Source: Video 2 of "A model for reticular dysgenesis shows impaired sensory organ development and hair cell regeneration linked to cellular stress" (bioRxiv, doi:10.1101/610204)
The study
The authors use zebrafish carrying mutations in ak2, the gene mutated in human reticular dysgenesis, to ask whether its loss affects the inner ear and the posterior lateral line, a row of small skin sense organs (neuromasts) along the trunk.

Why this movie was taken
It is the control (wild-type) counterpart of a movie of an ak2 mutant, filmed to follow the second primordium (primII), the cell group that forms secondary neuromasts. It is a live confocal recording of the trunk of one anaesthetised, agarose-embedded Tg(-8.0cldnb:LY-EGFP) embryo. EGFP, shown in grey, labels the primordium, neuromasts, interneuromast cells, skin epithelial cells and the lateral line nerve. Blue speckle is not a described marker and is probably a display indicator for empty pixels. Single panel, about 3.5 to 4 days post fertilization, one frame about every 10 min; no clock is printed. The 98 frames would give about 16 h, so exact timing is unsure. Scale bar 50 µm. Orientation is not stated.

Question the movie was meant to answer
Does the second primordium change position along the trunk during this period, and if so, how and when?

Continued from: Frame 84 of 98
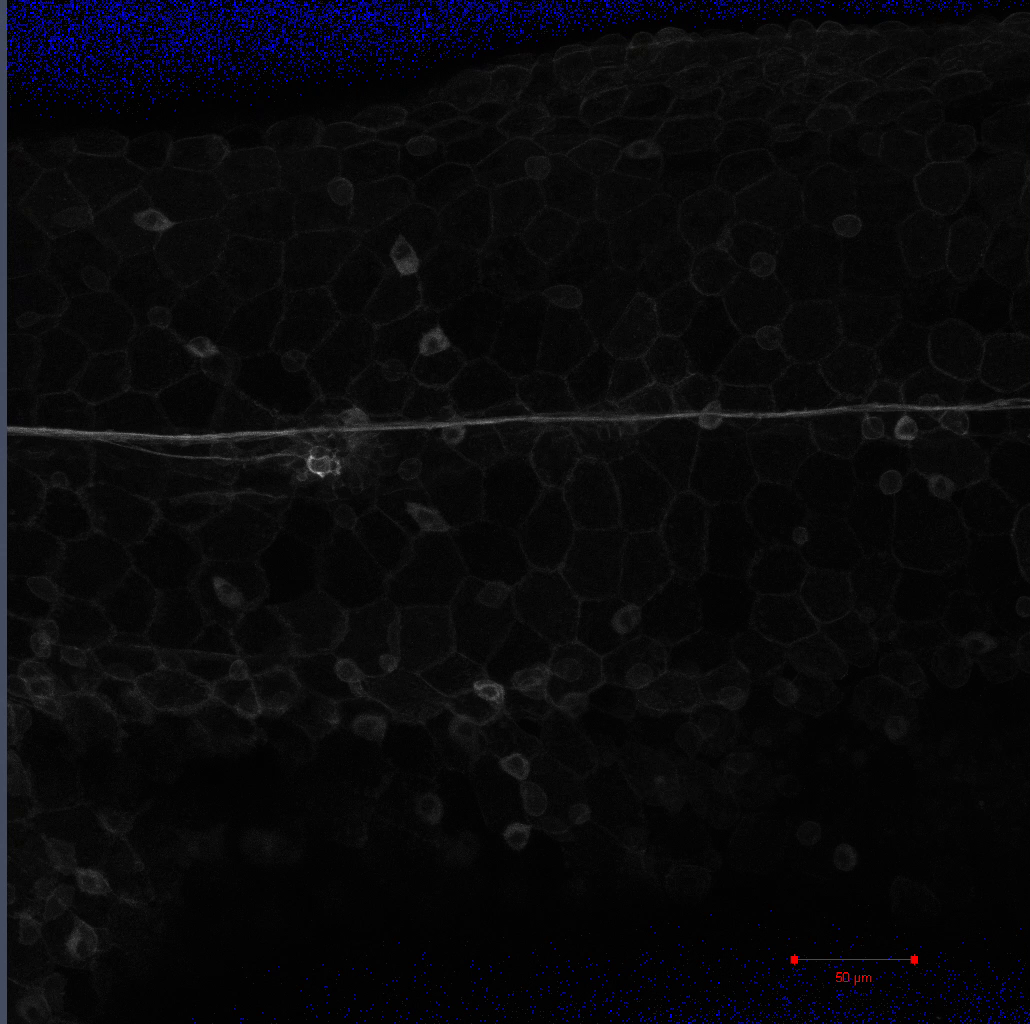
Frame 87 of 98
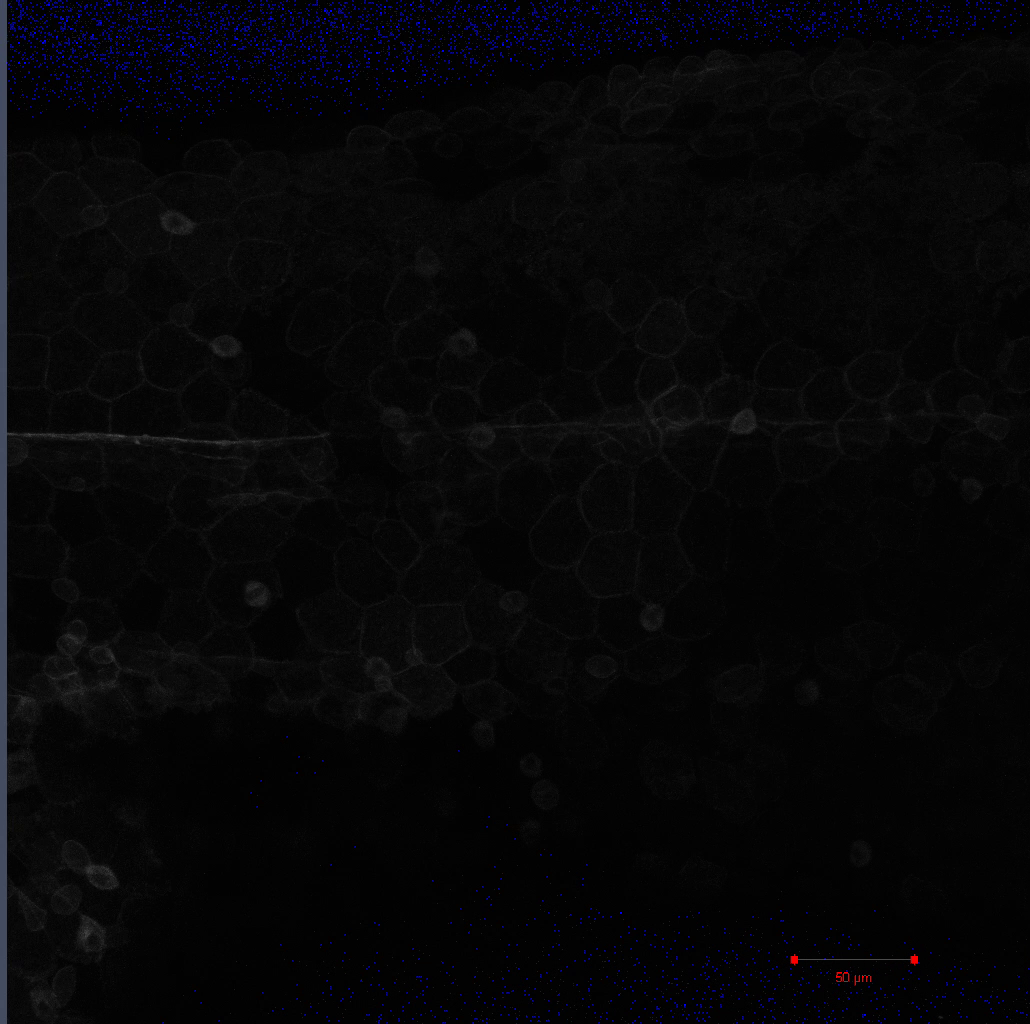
The neuromast breaks up and the surrounding tissue starts to fail. Within one frame, about 10 min nominally, the bright ring and its halo are replaced by a dark hole beside the nerve, bordered by several small rounded cells. Over the next two frames the nerve is interrupted across the hole, ending bluntly on the head side and continuing only as a dim line beyond it. By the end, large skin cells around the site have rounded up and pulled apart, leaving dark gaps between them, and part of the dorsal skin has turned granular.

Cells rounding and separating while still in view are not explained by a simple focus shift; detachment and death fit better, with the nerve perhaps torn or hidden as the tissue retracts. Anaesthesia, light damage or poor oxygenation are possible causes, none of them reported by this movie.

The skin moves about 6–9 µm, reversing the recent drift. Faint curved membranes at primII's stopping place last through most of the interval, then become hard to separate from rounding skin cells. This shared displacement says nothing about migration.

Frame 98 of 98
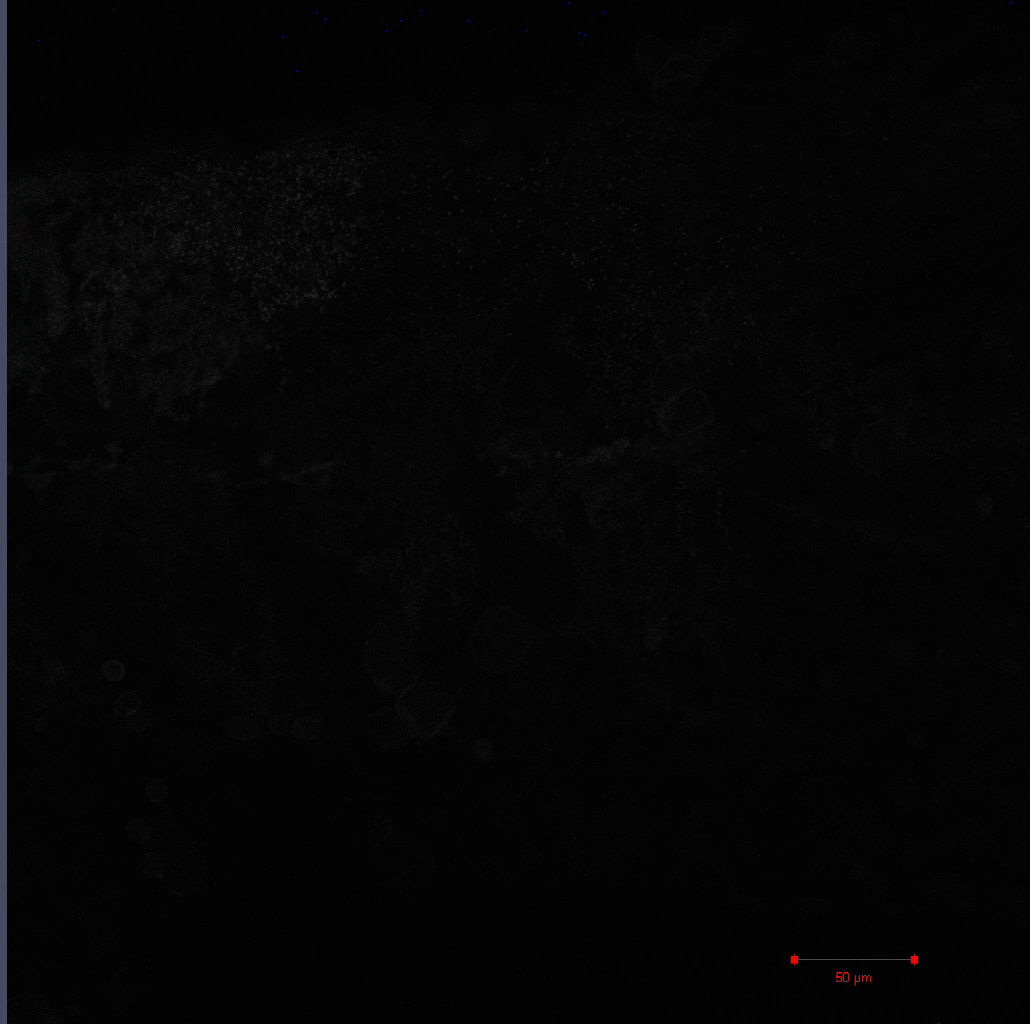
The trunk's skin and lateral line lose their organisation over nominally 1.8 h as the tissue fails. The nerve, already interrupted at the former neuromast, fades first beyond the gap and then along its brighter stretch, leaving broken, blotchy remnants along its course. Skin cells that had begun to round separate further and most disappear, while a few, including an angular one beside the nerve, persist nearly in place. Swelling, membrane rupture and axon fragmentation would fit, as when a fish dies during a long recording, though the cause is not shown.

Bright granules spread through the dorsal flank, which was already textured when the interval began. The bright zone moves from the tail side toward the head by roughly 260 µm in about 50 min, then slows, and the tail side darkens behind it. This is probably a wave of epithelial breakdown. It resolves no primordium cells, lies off the nerve's route, runs opposite to primII and is far too broad and fast to be primII.

PrimII can no longer be distinguished, so this collapse cannot be used to judge its migration.

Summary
Known work shows that the posterior lateral line is assembled by migrating primordia that leave neuromasts along the trunk, where afferent axons find hair cells. In this wild-type fish, the nerve is already laid beneath a closed skin sheet at the start. PrimII is a dim strip of crowded cells pressed against the nerve, with a side axon ending in a branched arbor behind it.

PrimII moves along the nerve, away from where that axon leaves the bundle. The arbor advances with it for about 4.5 h, gaining roughly 17 µm, then nearly stops while primII goes on. The arbor closes into a ring by about 11 h, with radiating membranes around it, probably a neuromast left behind by primII. PrimII itself pauses from about 9 h.

From about 14 h the neuromast breaks up, skin cells round and separate, and the nerve and skin fade, probably as the fish dies. All times are nominal.

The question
Yes. PrimII changes position along the trunk. Measured against the skin, its front advances about 80 µm in the first 8–9 h, averaging near 9 µm/h. The advance is uneven: about 10–15, 15, 20 and 30 µm in successive intervals of about 2 h (frames 1–14, 14–27, 27–40, 40–53). Its rear also moves on, clearing the stretch ahead of the arbor between about frames 40 and 50, so this is migration rather than stretching alone. The front then stays within a few micrometres until about frame 77, beside a small cell on the nerve. Whether that pause is normal, a step toward depositing another neuromast, or an early effect of failing health cannot be told. The direction is presumably tailward, as known for primII. Frames 85–98 cannot be used. The companion mutant movie also shows a dim cell group advancing along the nerve, which supports this identification; one fish of each kind cannot rank their speeds.

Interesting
1. The afferent arbor advances with primII, stops while primII continues, and then cycles through loops and open twigs before forming a ring (frames 1, 27, 40, 66). The axon may ride with trailing cells until they are deposited as a neuromast. Confidence is high for the movements, moderate for deposition. Sparse axon labelling with a nuclear primordium marker and a hair-cell reporter would test it; so would ablating the trailing cells.

2. Small bright skin cells change shape while large neighbours hold their arrangement; some elongated cells become rounder or show a dark centre by frame 66, and one small cell wanders about 20 µm away from the nerve by frame 53. They may be ionocytes or their precursors. Confidence is low for identity, because focus also changes. Ionocyte and immune-cell reporters and altered water salinity would test this.

3. Tissue fails at the neuromast and the dorsal skin within a few frames of each other, and a bright granular zone then crosses the dorsal flank from tail to head at roughly 5 µm/min. Confidence is high for tissue failure, low for where it began. A membrane-permeability dye, heartbeat monitoring and lower light dose would test the cause.

